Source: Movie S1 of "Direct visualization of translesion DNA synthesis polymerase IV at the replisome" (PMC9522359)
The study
The authors rebuild bacterial DNA replication from purified E. coli proteins in a flow cell, with no cells present, film individual DNA molecules by TIRF microscopy, and test what the translesion polymerase Pol IV does to the replisome.

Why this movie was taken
It is the control reaction without Pol IV. Tailed circular DNA templates (rolling-circle substrates) are anchored to the glass. Replisomes are assembled on them with one dNTP missing, unbound proteins are washed out, and a "Start" mix with all four dNTPs, SSB, β clamp and DnaG primase is flowed in. SYTOX Orange stains double-stranded DNA, shown here in greyscale. It is a single field; the red "x" marks one molecule the authors analysed separately. The printed clock runs from 0.0 to 287.1, presumably in seconds (no unit is shown). Scale bar 5 µm, equivalent to 17.5 kb of double-stranded DNA at a flow rate of 1,250 µl/h.

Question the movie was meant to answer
Without Pol IV, what happens to individual DNA templates over time, in how many of them, and how fast?

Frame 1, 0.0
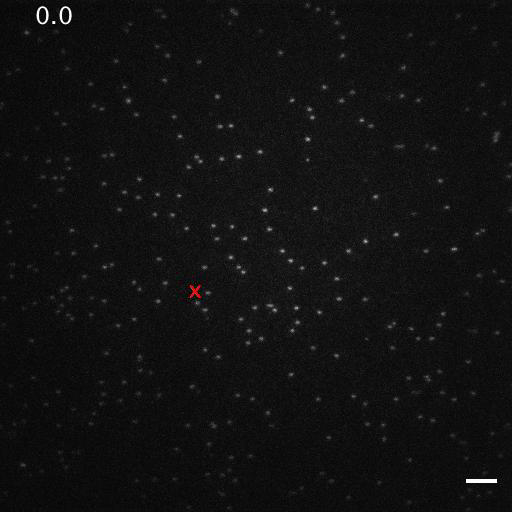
Each template is a double-stranded DNA circle with a 5′ tail, anchored to the glass. In a working E. coli replisome, DnaB helicase encircles the displaced strand and unwinds the circle, while Pol III, held by the β clamp, extends the leading strand around it. The outgoing strand is coated by SSB, primed by DnaG and copied as Okazaki fragments, so the circle spools out a growing double-stranded tail. SYTOX Orange stains that tail and flow stretches it, so tail length reports DNA made, about 3.5 kb per µm. The circle never runs out, so growth ends only when the replisome stalls or falls apart, or the DNA breaks.

The experiment asks how many templates fire, and how fast and how far they go, without Pol IV competing for the clamp or primer end.

At clock 0.0 the templates look essentially unreplicated: a couple of hundred or more compact spots, with no long tails. A few, such as the short streaks above and right of centre, are slightly elongated and may be longer or neighbouring DNAs. Spots dim toward the edges, probably from uneven illumination rather than less DNA. SYTOX does not show which circles carry a replisome; only growth will reveal that.

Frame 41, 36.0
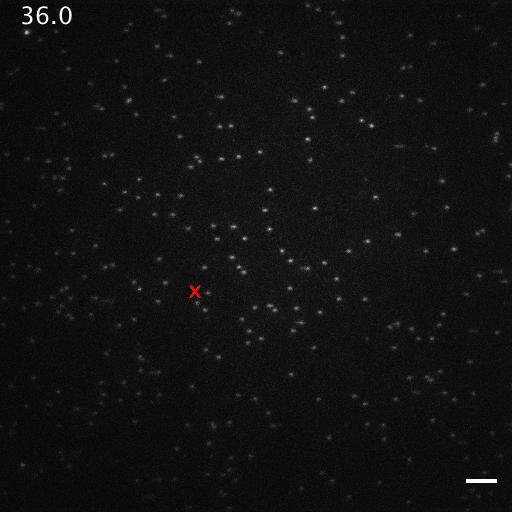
The first replisomes have probably started, out of step with one another and on a minority of templates. A scattered subset of DNAs, including one just below and right of centre, have gone from spots to short streaks. They lengthen to the right, so flow probably runs that way, carrying each circle downstream of its anchored 5′ end as the tail spools out. Several other spots only shift slightly the same way, perhaps tails still too short to resolve.

The template near the centre stays nearly compact until about clock 18, then stretches behind a bright leading spot and is roughly 1 µm longer by 36.0. That is about 3 kb, or some 150 bp per second if the clock is in seconds. The estimate is rough: a tail this short is probably not fully extended by flow, which would hide some of the DNA, while stretching of the template's own circle could add length that is not synthesis. If it is a tail, its SYTOX stain suggests that the lagging strand is being primed and copied.

Most templates, including those beside the red "x", are unchanged. They may lack a complete replisome or be waiting for the Start mix or for initiation; these frames cannot separate those.

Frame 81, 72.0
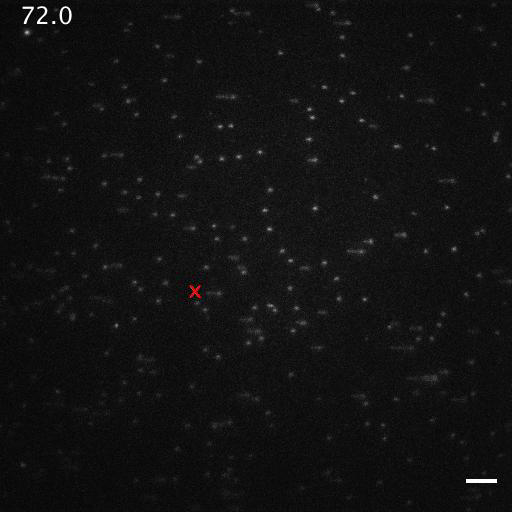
Several dozen templates have now lengthened, still asynchronously, and many of the early ones have already lost their leading ends. The template beside the red "x", inert at 36.0, begins to stretch at about 54 and is some 1.5-2 µm longer by 72.0. A neighbour right of centre starts at about 48–54 and gains roughly 2 µm. That is about 5–7 kb each, or very roughly 300–400 bp per second, about twice the pace of the first starter. Several that began near 36, toward the top and right edges, add only 1.5-2.5 µm over the whole interval (150–250 bp per second). Delay therefore does not lie in initiation alone: early elongation is also slow, or short tails are incompletely stretched.

The early starter near the centre lengthens until about 58, then its bright leading spot vanishes and a shorter, dimmer streak remains. The field is still sharp then, before it blurs at about 66, so focus does not explain the loss. Some twenty templates, including one farther up and right, lose their leading spot in the same way between about 50 and 72. Probably the DNA broke near the circle, perhaps at a nick, a single-stranded gap or through dye photodamage, and flow carried the circle away.

Many templates remain compact.

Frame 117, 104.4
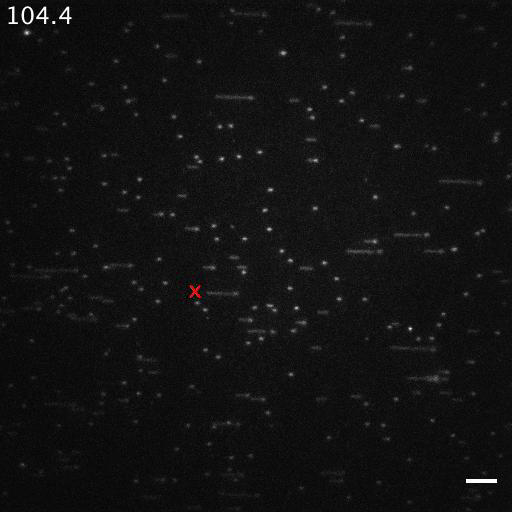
Replisomes are now in sustained elongation, and the fastest make DNA at a few hundred bp per second. Their anchored ends stay put while the flow-carried ends advance, as expected if each circle rides at the tip of its tail. The template beside the red "x" gains about 2.5–3 µm (10 kb, roughly 300 bp/s). One toward the right edge, already growing slowly before 72, gains about 4 µm (13–15 kb, roughly 450 bp/s). Other early starters near the top and lower right also quicken, to about 300–500 bp/s from 90 onward. A rise shared by separate molecules suggests a common cause, such as the Start mix reaching full strength or longer tails being better stretched, rather than each replisome changing independently. Growth shows no obvious long pauses, though blur around 77–83 limits the detail.

Several tails end in a distinct spot, probably the circle itself. In one right of centre, a dim gap precedes that spot, possibly SSB-coated lagging strand not yet copied, which SYTOX would stain poorly.

Firing continues: a compact template right of the long pair starts at about 85 and is now a streak of about 3 µm. Leading ends are still being lost. One short DNA at upper left loses its end spot at about 80, and the 4–5 µm tail near the top left loses its own at about 102. Both are shorter and static afterwards, consistent with the circle breaking away. Many other short streaks have no leading spot and do not lengthen, and many compact DNAs have not fired.

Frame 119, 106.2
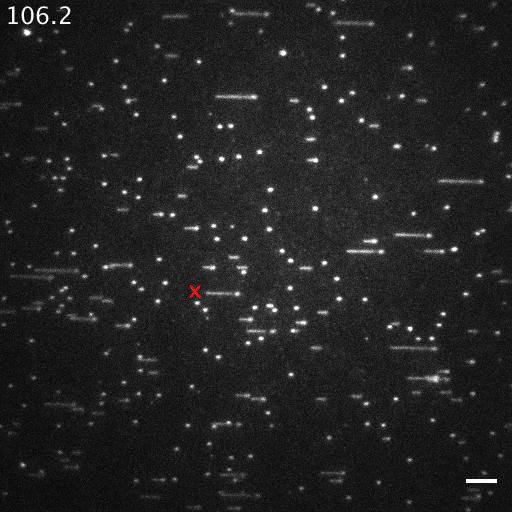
Replisomes already elongating carry on, but 1.8 clock units adds little DNA. The circle on the template beside the red "x" advances about 0.2 µm (roughly 0.6 kb), and several longer tails extend by about 0.2–0.4 µm, while compact, unfired templates stay put. That difference fits continued rolling-circle synthesis over simple drift, though each step is near the resolution limit and too small for a reliable rate. No template clearly starts or breaks.

The field-wide brightening is not a burst of synthesis: unfired circles and background more than double in signal along with the tails within two frames, as a change of illumination or camera gain would do. Dim tails toward the left edge now show clearly, so the dimmer 104.4 view hid some DNA. The shortened tail near the top left is a real loss, however: its end spot does not reappear in the brighter view, so its circle has probably broken away.

In the tail right of centre, the stretch before the circle now looks faint rather than empty, suggesting a partly copied lagging strand rather than a wholly single-stranded gap.

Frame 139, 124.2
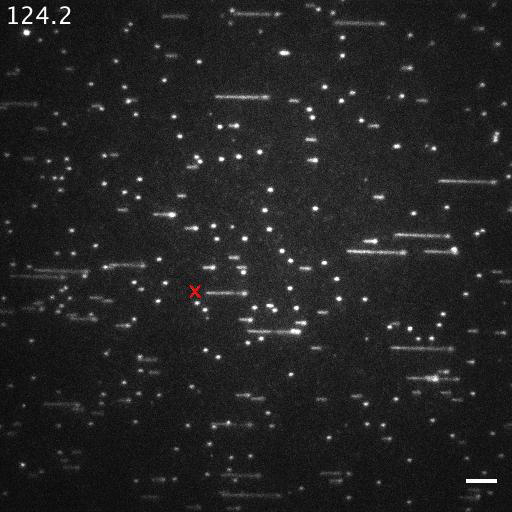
Established replisomes keep synthesising without an obvious long pause, but at clearly different speeds. The template beside the red "x" adds about 1.1–1.3 µm (4 kb, roughly 200–250 bp/s if the clock is in seconds), while the long one right of centre adds about 3.5 µm (12–13 kb, roughly 700 bp/s). Most other long tails fall between these, so individual replisomes under the same conditions differ severalfold at a given moment.

Three growing ends now reach neighbouring DNAs, so the brighter tips there are overlaps rather than extra synthesis.

Other products are static, including a 4 µm tail at upper left. It carries no bright leading spot since about 102, so it has probably lost its circle, and its replisome with it, rather than merely stalling.

One compact DNA above the long pair opens abruptly into a short streak at about 118, then stops. That change looks less like replication than a circle breaking and being stretched linear, or a surface contact releasing. Most static short streaks may end up this way. Their lengths cluster near 2 µm (about 7 kb) and they carry only slightly more stain than one unreplicated template, as expected for single opened circles; tails cut at random would vary more. Many of the several dozen DNAs that lengthened early therefore probably did not become lasting replication products.

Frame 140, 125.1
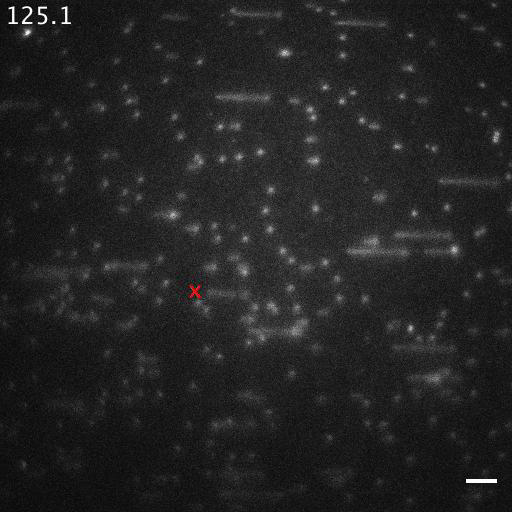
The replisomes show no resolvable change over these 0.9 clock units. At the 250-700 bp/s estimated so far, each would add only about 0.2-0.6 kb, or less than 0.2 µm of tail. The long tails in the upper and right parts of the field, and the one beside the red "x", keep their anchored ends in place and are still continuous. Their growing ends seem slightly farther downstream, but blur widens them by at least that much, so this cannot be read as a burst of synthesis.

The widespread dimming is a focus loss, strongest in the lower field, rather than DNA breaking or shedding SYTOX: unfired circles blur and fade together with the replicated tails, and the spots keep their positions. Thin tails near the bottom edge almost vanish because their stain is spread along the DNA, so their disappearance here is not evidence of breakage. Whether any replisome stopped or any tail was lost must wait for a sharp frame.

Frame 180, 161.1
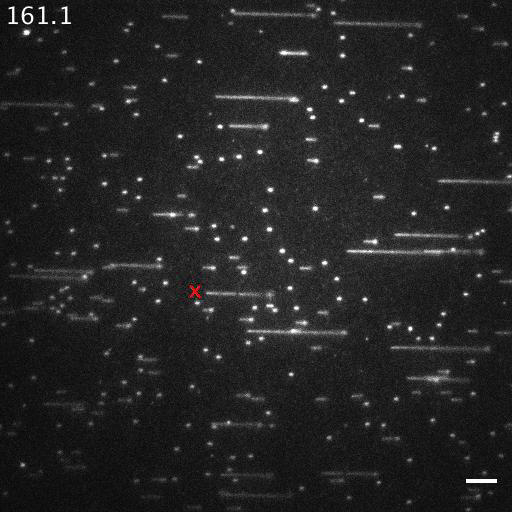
Established replisomes keep synthesising DNA, and the return of focus brings back the thin lower-field tails, so the dimming at 125.1 was not breakage. Two tails near the top each gain about 6 µm (about 20 kb, nearly 600 bp/s if the clock is in seconds). The tail below centre advances steadily by about 7 µm, near 700 bp/s. The template beside the red "x" adds about 4 µm (14 kb, roughly 400 bp/s), faster than in the previous interval, so one replisome can change pace. Its tail has faint gaps, possibly lagging-strand stretches not yet copied.

Arrest has already begun elsewhere. The tail just left of the "x" stops at about 8 µm by 146, one at the far left stops near 130, and one in the lower field near 158, all still anchored and stretched. Breakage also continues: just before 161 a tail at lower right loses its leading spot and about 3 µm of its downstream end between neighbouring frames.

Late activity continues too: a short DNA above centre, compact until about 115, extends to about 6 µm, and a bright compact template near the top to over 4 µm. A compact template at upper left starts only at about 150. The lower tail of the right-hand pair runs into its downstream neighbour, so that line is not one product.

The short tail at upper left remains static, and most compact templates stay inactive, perhaps lacking functional replisomes.

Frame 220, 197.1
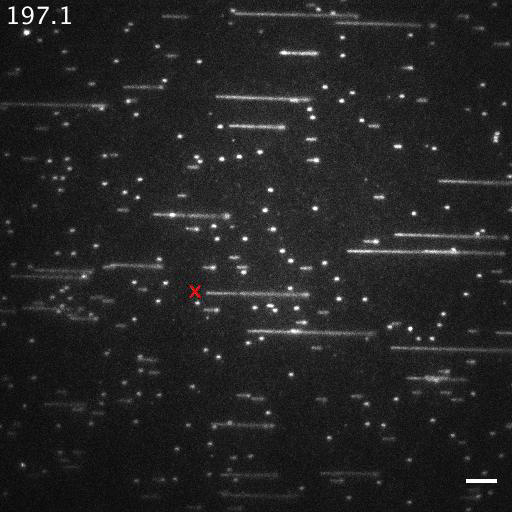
Many replisomes keep elongating and lagging-strand gaps are being filled, while others come to a halt. The template beside the red "x" gains about 6 µm (21 kb, nearly 600 bp/s if the clock is in seconds), faster again than before. A dim gap in its tail, present since about 108, holds its distance from the anchor until about 179, then stains by about 185 while the circle moves on. That supports my earlier guess that such gaps are uncopied, probably SSB-coated lagging strand, here completed some 75 clock units after the leading strand passed. Near the top, the right-hand tail still has a dim gap before its end spot.

Paces differ widely: the left tail of the top pair gains 6–7 µm (over 600 bp/s), but the bright one below it under 2 µm (about 150 bp/s). The DNA above left of the "x", which began near 98 and had slowed to about 120 bp/s from about 135, accelerates at about 168 and adds some 5 µm (over 600 bp/s). One replisome can therefore crawl and then recover. A gap in its tail also fills near 198. A short DNA at upper left extends by 4–5 µm.

Arrest is spreading, molecule by molecule: both members of the overlapping right-hand line stop at about 168 and 177, a tail near the bottom at about 171, and the one above centre at about 181. The tail just left of the "x" remains stopped. Most compact templates remain inactive. Several right-hand products reach the field edge, so their full lengths are no longer measurable.

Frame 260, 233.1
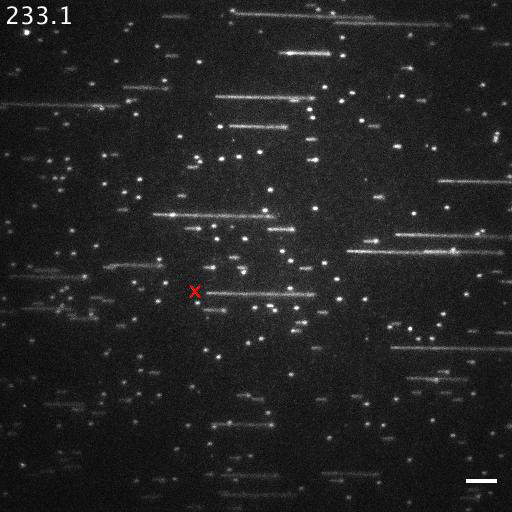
More replisomes are now slowing or stopping, while a few still run fast. On the template beside the red "x", the circle advances less than 1 µm (2–3 kb), nearly all before about 206, so its earlier acceleration has given way to a stall. The short product at upper left stops at about 200, and most other long tails barely lengthen. Free Pol III and helicase were washed out and are not in the Start mix, so a replisome that falls apart probably cannot be rebuilt, though a pause could look the same. In a similar flow-cell assay, synthesis stops when an essential replisome part dissociates because it is washed away [PMC4041431].

The DNA above left of the "x" keeps growing, adding nearly 7 µm (23–25 kb, over 600 bp/s if the clock is in seconds). A compact template near the centre, barely stretching since about 190, runs fast after about 209, reaches about 4 µm by 225, then stops.

Breakage also ends synthesis: the 20 µm product below centre is still whole at about 209 and disappears from its anchor outward within a single frame, so it was cut near the anchor or detached. The short DNA left behind shows that its bright patch was an overlapping neighbour. A far-left tail, already static for some 80 clock units, loses its downstream part and end spot at about 212, so breakage can also strike products whose synthesis has ended.

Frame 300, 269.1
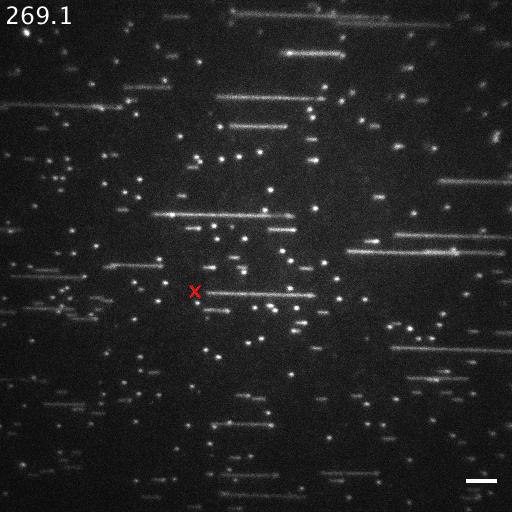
Synthesis is now limited to a dwindling set of replisomes, and most of those have slowed. On the template beside the red "x", the circle has hardly moved since about 206, leaving a product of about 17 µm (60 kb). So long a halt makes dissociation of Pol III or helicase more likely than a brief pause, though the frames cannot show which. Its tail is still anchored and stretched, so breakage did not end synthesis. Its length is in the range reported for reconstituted E. coli replisomes working without free replacements, on average about 70–87 kb [PMC5403216, PMC4041431]. The DNA near the centre that started late also remains stopped at about 4 µm.

The DNA above left of the "x" still grows steadily, but its 3–3.5 µm gain is about 300 bp/s, roughly half its earlier pace if the clock is in seconds. The left tail of the top pair gains about 2.5 µm (240 bp/s), and an upper-centre tail below it under 2 µm, its end spot advancing beyond a dim stretch. The bright tail near the top adds about 1 µm by 248, then meets a neighbouring compact DNA that hides its end.

No long tail clearly breaks, although two short DNAs that overlapped long tails disappear, one at about 245 and one at about 263. Upper-right blurring is focus loss.

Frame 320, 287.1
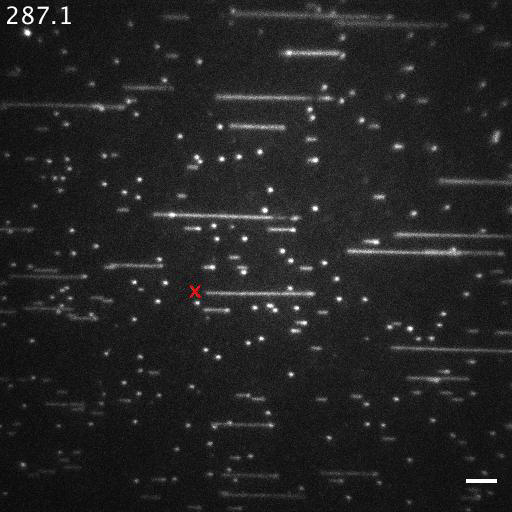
Replication is nearly over in this field, and the few replisomes still working are slow. The DNA above left of the "x" gains only about 1 µm (3–4 kb, roughly 200 bp/s if the clock is in seconds), down from about 300. Its product is now about 24 µm (84 kb). The stretch just behind its leading spot stains faintly, suggesting that the circle still advances ahead of incompletely copied lagging strand. At the far left edge, the end of a tail that enters from outside the field advances about 2 µm; its anchor lies out of view, so late synthesis has not wholly ceased, but that product's length is unknown.

The template beside the "x" and most other long tails are static but still anchored and intact, which strengthens the case for lost or permanently stalled replisomes. The spot ending one upper-centre tail, separated from it by a dim gap, stretches downstream by about 1 µm around 281–284. It is the same end spot that has been creeping forward, so this is more likely its circle opening than a neighbouring DNA, though a late burst is possible.

Most compact templates never fired. Without Pol IV, then, a minority of templates replicate, typically at a few hundred bp/s with large variation, until replisome arrest or DNA breakage stops them.

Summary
The replisome unwinds an anchored DNA circle with DnaB while Pol III extends the leading strand. The outgoing strand is primed and copied, so the circle rides downstream at the tip of a SYTOX-stained double-stranded tail. At clock 0.0 about 300 templates are compact. The first lengthen at about 18-36, slowly (150-250 bp/s, clock in seconds); others start out of step, the last clear one at about 190. Several dozen lengthen only to about 2 µm and many of these abruptly lose their leading spot, mostly at about 50-80, leaving static streaks. The survivors elongate at mostly 200-700 bp/s from about 90. The template beside the red "x" starts at about 54, speeds up from roughly 200-300 to nearly 600 bp/s, then halts at about 206, with some 17 µm (60 kb) made. Other products stop at widely different times, from about 130 to 225, most still anchored and intact, probably because replisomes dissociated or stalled permanently. Breakage or detachment ends others, including the 20 µm product below centre, lost within one frame at about 209. By 287.1 few replisomes still work, and slowly.

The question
The movie answers this partly. Without Pol IV, a minority of templates become long products: by 287.1 roughly 20-25 tails exceed about 5 µm, some 8% of the starting DNAs. They grow mostly at 200-700 bp/s and reach about 25 µm (roughly 90 kb). Frames 0.0, 104.4 and 197.1 show firing and growth; comparing 124.2, 197.1 and 287.1 shows arrest accumulating. The fraction is approximate, because most short streaks may be opened circles, tails overlap, some leave the field, and SYTOX cannot reveal which compact DNAs carry replisomes. Blur limits frames such as 125.1. The movie alone cannot show Pol IV's effect, which needs the matched reaction.

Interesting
First, replisomes stop one by one over some 100 clock units, leaving intact tails. With free Pol III and helicase washed out, that spread suggests random loss of an essential part rather than one field-wide event, and the longest products resemble the 70-87 kb averages reported without free replacements [PMC5403216, PMC4041431]. The arrest is clear, its cause uncertain; dye or laser damage is also possible. Supplying Pol III or DnaB separately, or reducing illumination, would separate these, and labelled proteins would show which leaves.

Second, dim gaps in some tails, including one beside the "x" that persists from about 108 and stains by about 185, suggest that lagging-strand copying can trail the leading strand by over a minute. Another in the lower field never fills. I am moderately confident. Labelled SSB should mark the gaps, and changing the DnaG concentration should change their number and length.

Third, individual replisomes change pace: the DNA above left of the "x" starts near 98, crawls at about 120 bp/s from about 135, then exceeds 600 bp/s after about 168. This could reflect polymerase exchange within the complex, helicase state or unresolved pauses. I am fairly sure of the rate changes, less of their origin; faster imaging with labelled Pol III could test it.

Fourth, the short streaks cluster near 2 µm (about 7 kb) with little more stain than one template, so they are probably single opened circles. Measuring the length of deliberately linearised template under the same flow would test this.

